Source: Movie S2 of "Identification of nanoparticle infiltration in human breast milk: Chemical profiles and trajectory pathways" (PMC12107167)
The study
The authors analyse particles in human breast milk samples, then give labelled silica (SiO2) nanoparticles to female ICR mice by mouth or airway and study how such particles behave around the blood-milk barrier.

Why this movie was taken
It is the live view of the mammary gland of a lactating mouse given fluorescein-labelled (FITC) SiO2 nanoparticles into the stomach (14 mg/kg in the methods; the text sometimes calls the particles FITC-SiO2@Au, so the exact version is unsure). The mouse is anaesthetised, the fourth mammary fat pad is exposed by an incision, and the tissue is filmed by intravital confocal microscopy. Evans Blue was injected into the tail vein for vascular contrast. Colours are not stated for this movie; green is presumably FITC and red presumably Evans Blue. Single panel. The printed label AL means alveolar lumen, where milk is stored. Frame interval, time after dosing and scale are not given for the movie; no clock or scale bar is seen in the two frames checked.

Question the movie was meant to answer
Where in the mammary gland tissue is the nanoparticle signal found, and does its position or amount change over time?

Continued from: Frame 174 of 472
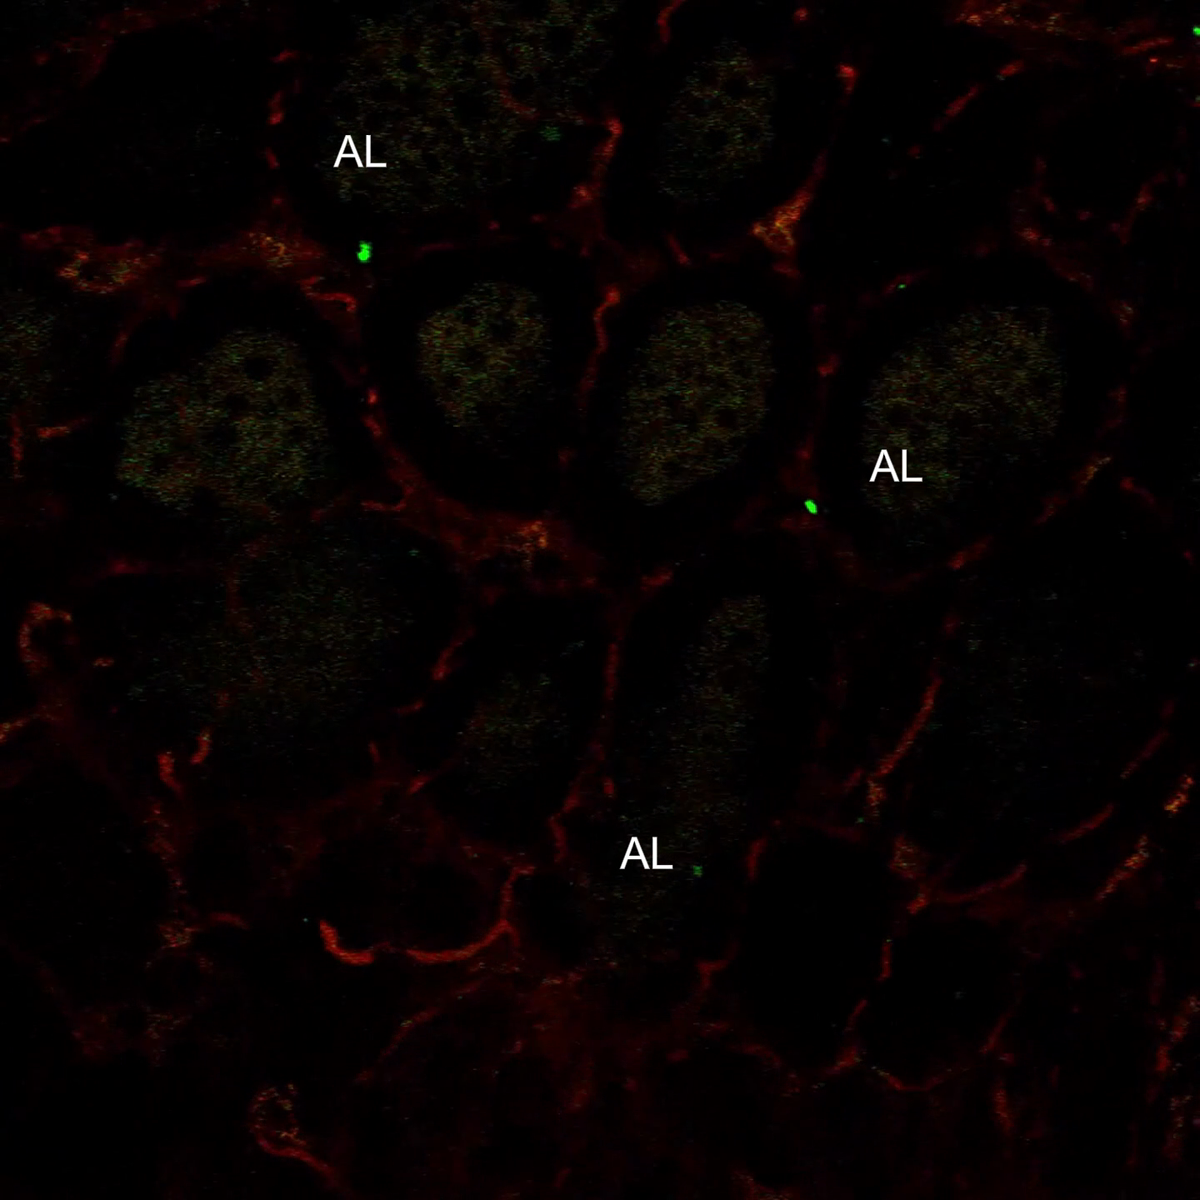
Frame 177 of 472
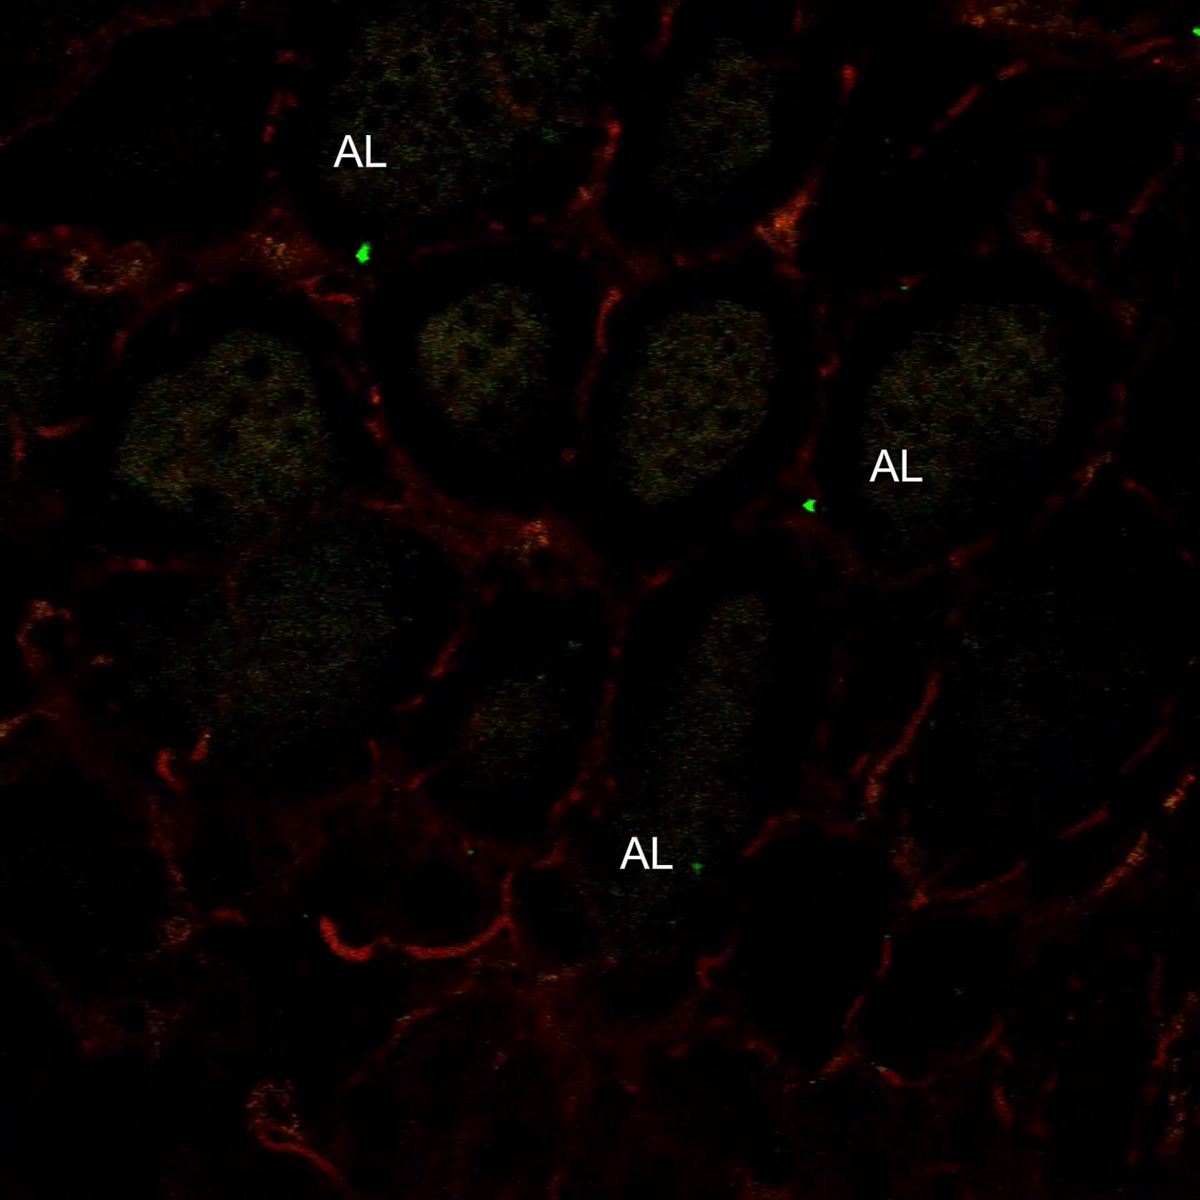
The gland begins another swing through depth, and its particle deposits stay with the tissue. In a single step the lower tissue moves slightly and the dim lumens brighten in both channels, so the section is starting to change. The lowest-lumen speck sharpens, and the speck at the edge of the larger dim lumen is lost. Both large clusters stay beside the same septa.

Weak specks also show around the small dim lumen. One lies in the dark rim between milk and septal capillary, which suggests epithelium, and another at the milk's edge. They are near the detection limit, so local retention is plausible but unproven, and neither is clearly in milk.

The septal vessel above the curved capillary breaks up in this same step, separating the link that had joined them. The tissue shift is small, so blood cells moving into the plasma path probably contribute, alongside a slight change in depth. The curve's thin neck is much as before. No sustained milk entry is seen.

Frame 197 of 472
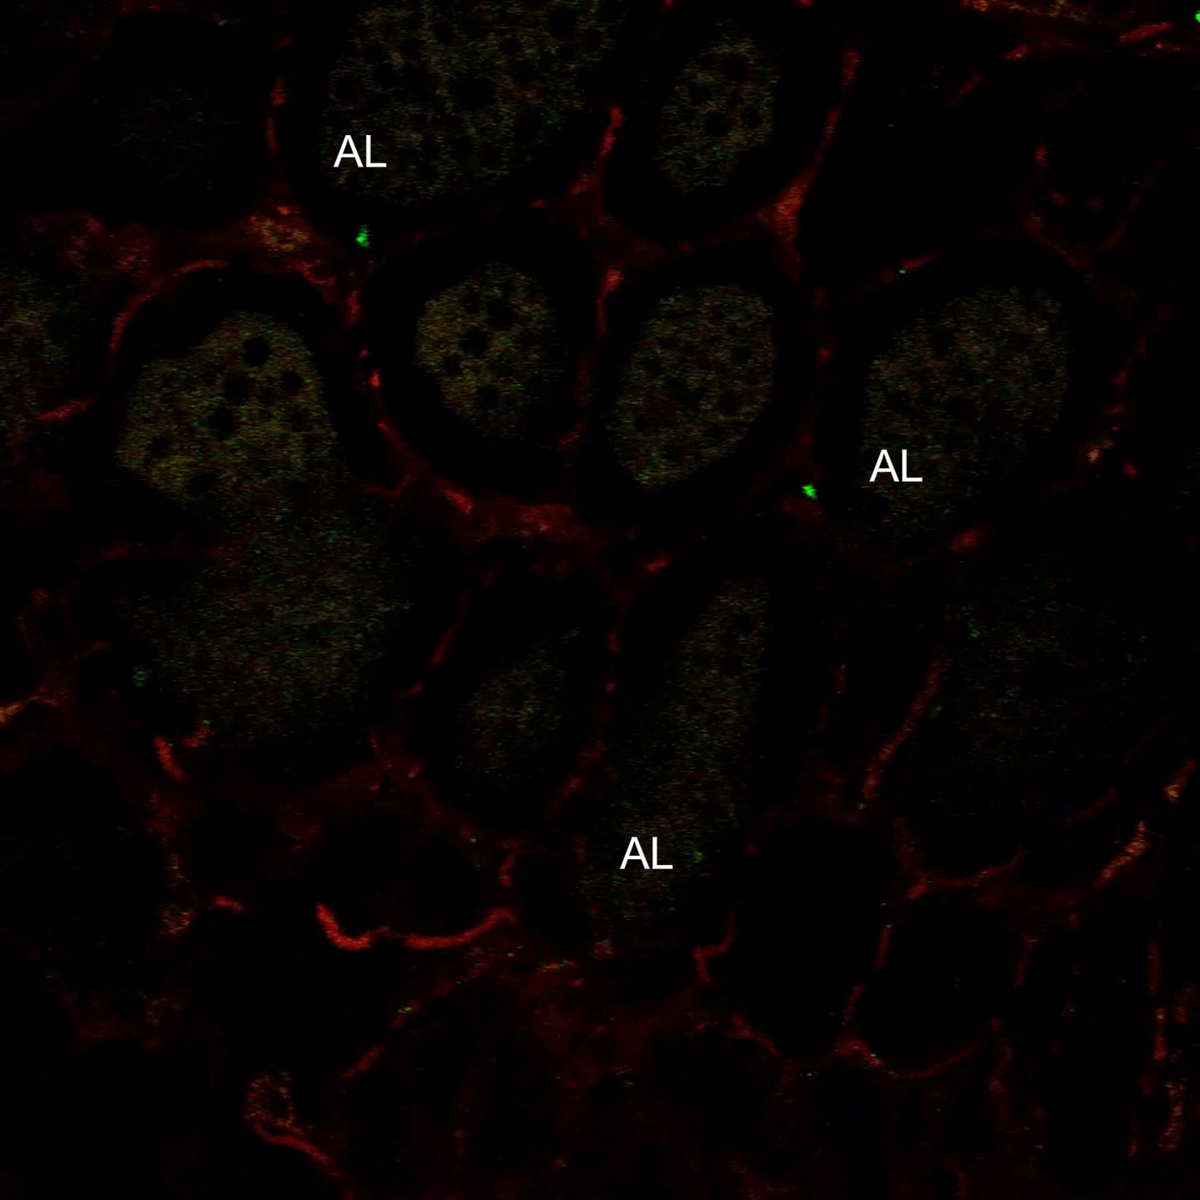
The gland swings to the far end of its motion cycle, exposing more of its milk without any visible delivery of particles into it. Step by step, several lumens look broader and brighter in both channels with sharper fat-globule voids, while the two large FITC clusters and the lowest-lumen speck dim and some grainy stromal patches fade. Milk secretion or particle release would not explain these joint changes so well as a change in depth. Both clusters stay beside the same septa, still fitting retention.

The milk of the two large left-hand alveoli now appears almost continuous where a dark band separated them. They may open into a common space, as neighbouring alveoli often do, or overlap in depth; nothing shows their walls fusing.

A faint FITC patch recurs at the outer edge of the lower of these two lumens. It was also seen there on earlier swings to this depth, so it is probably a fixed local deposit, but it could lie in epithelium or milk. Evans Blue shows no clear leakage.

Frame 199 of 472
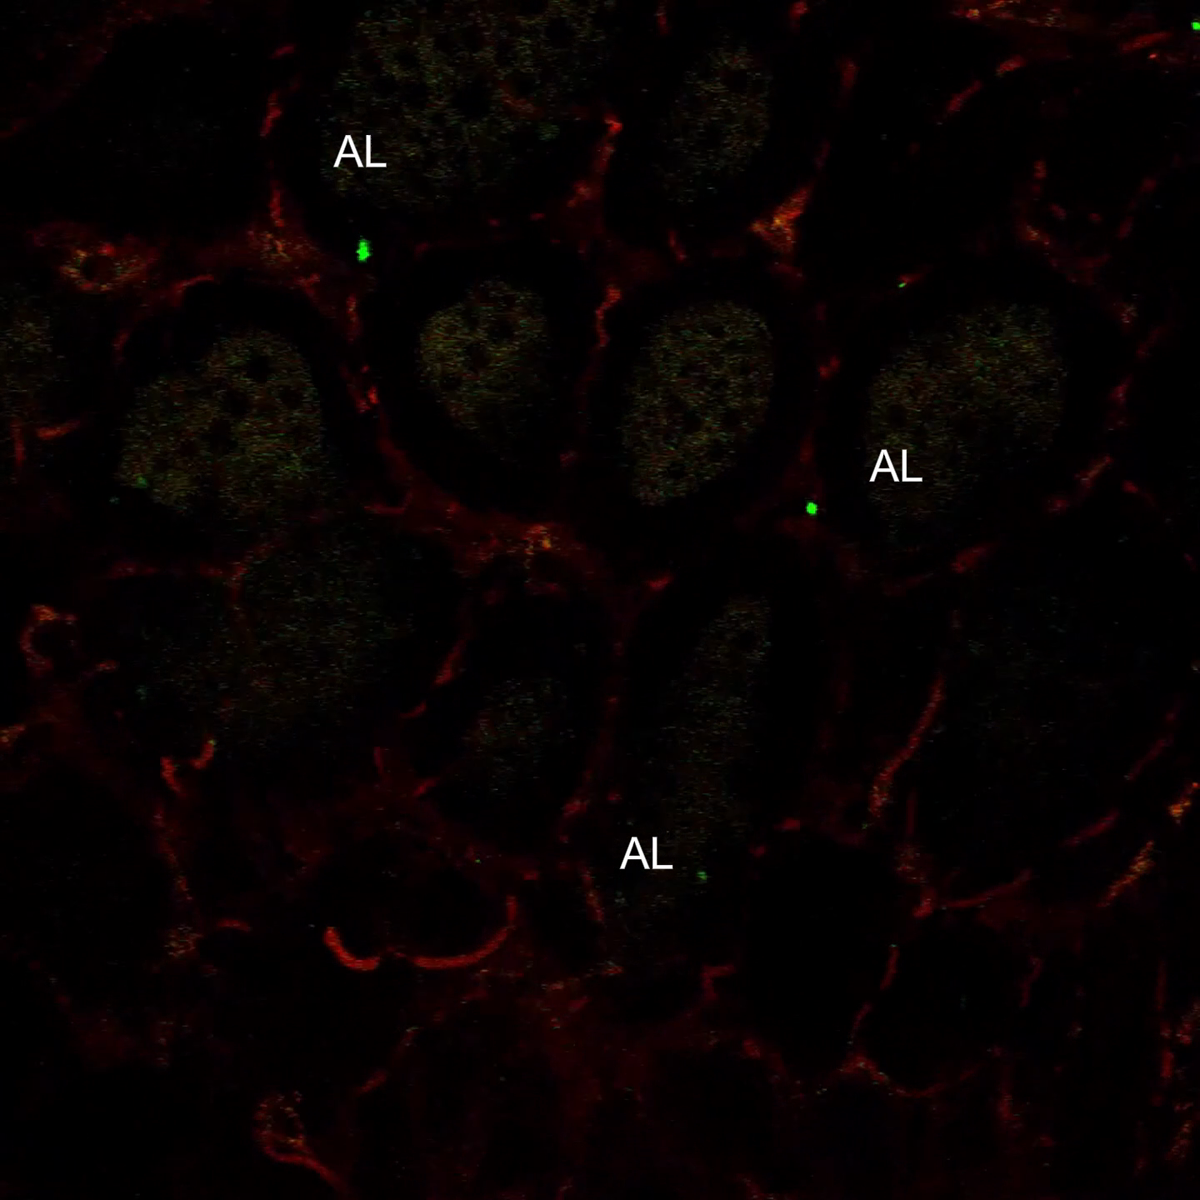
The gland makes another breath-like shift, and its particles stay put. In one step, the tissue moves together, milk dims in both channels, the two FITC clusters become brighter and more compact, and grainy stromal patches sharpen. This returns the section to its near depth, and argues against particle accumulation or milk removal.

The two large left-hand alveoli are separated again by a dark band, now with Evans Blue-filled strands along it, suggesting a vascular septum. This weakens my suggestion that they share a common space and favours overlap in depth, though an opening at another level remains possible.

The patch in the uppermost lumen becomes evident again, and a faint FITC spot shows at the lower edge of the upper left-hand lumen, where one was also seen near the start. Both emerge with the shift, so entry into milk cannot be inferred. The curved capillary's right arm and its septal connection also change in this step, so altered flow need not be involved.

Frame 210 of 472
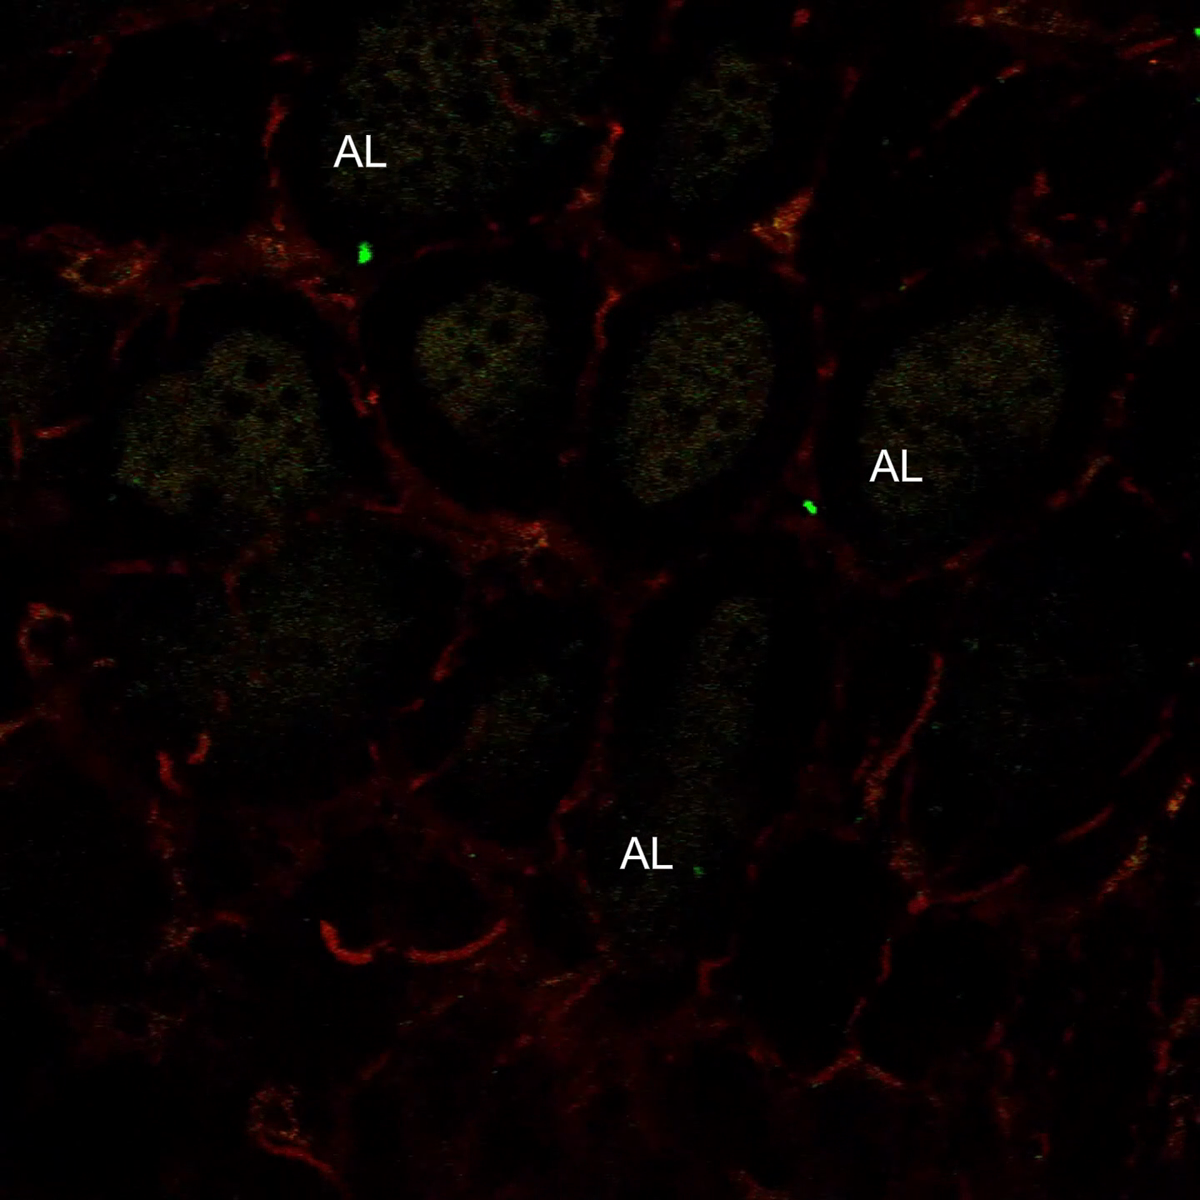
The gland keeps its particles in place while blood probably still moves through its capillaries. Small shifts carry tissue, clusters and lumens together and then mostly reverse. Both large FITC clusters stay beside the same septa, the lower one becoming more two-lobed, and the lowest-lumen speck persists, with no sustained entry into milk.

Below and beside the upper cluster, an Evans Blue-filled hook appears and then changes shape while the surrounding tissue stays almost at its starting place. Plasma filling a stretch as a blood cell leaves fits this better than motion alone, so flow regains some support there, though a lasting depth difference could contribute.

In the uppermost alveolus, a clearer Evans Blue strand crosses the milk outline close to the persistent FITC patch. It is probably a capillary in a fold or thin septum within the section's depth, which makes a wall location for the patch more plausible. The faint spot at the edge of the upper left-hand lumen also persists at similar strength, which supports a local deposit without showing which side of the epithelium it lies on.

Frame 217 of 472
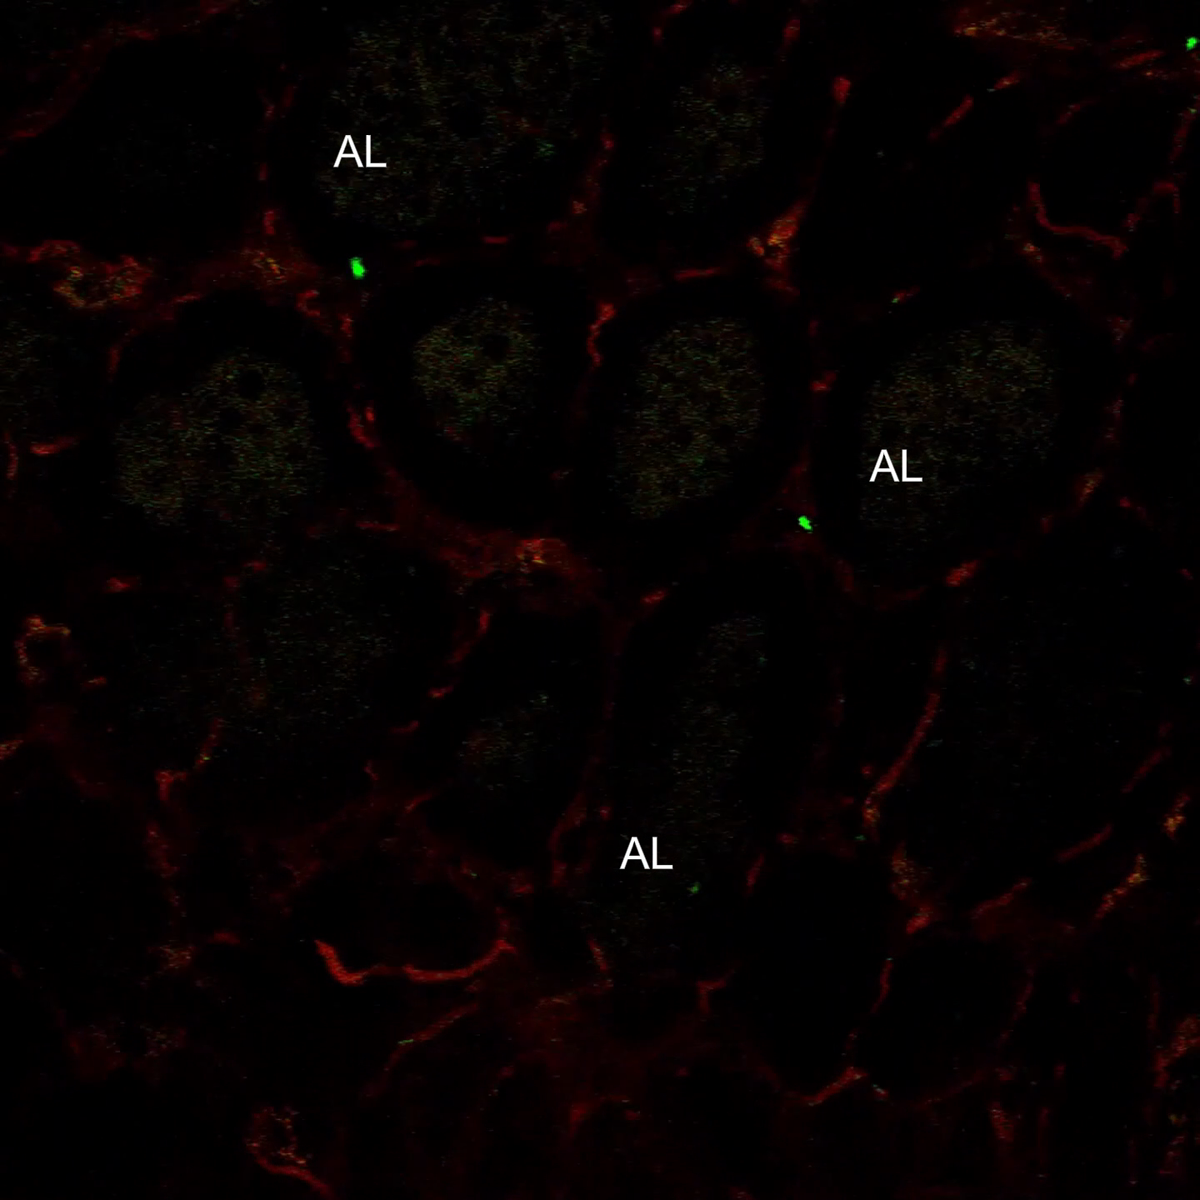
The gland starts another swing through depth and then jumps to a new resting place, carrying its particles with it. Before this last step the tissue was still moving toward the far end of its cycle; it then lands beyond its usual near position, with the lower tissue displaced more than the upper. Because the swing is cut short, some of the recording is probably missing here, so continuity across the step cannot be assumed.

Both large FITC clusters, the lowest-lumen speck and the spot at the upper right edge are found beside the same structures afterward, again fitting retention. Milk in the large left-hand lumen falls by over a third below its usual near-depth level, in both channels alike, while the clusters stay bright. A deeper or shallower section explains this better than milk or particles leaving.

The narrow neck of the curved capillary looks better filled and a vessel at the upper right becomes continuous after the jump. Depth suffices for both, although plasma replacing a blood cell is possible. In the uppermost alveolus, the Evans Blue strand is lost while the FITC patch persists, so the strand gives weaker support than I suggested for placing the patch in the wall.

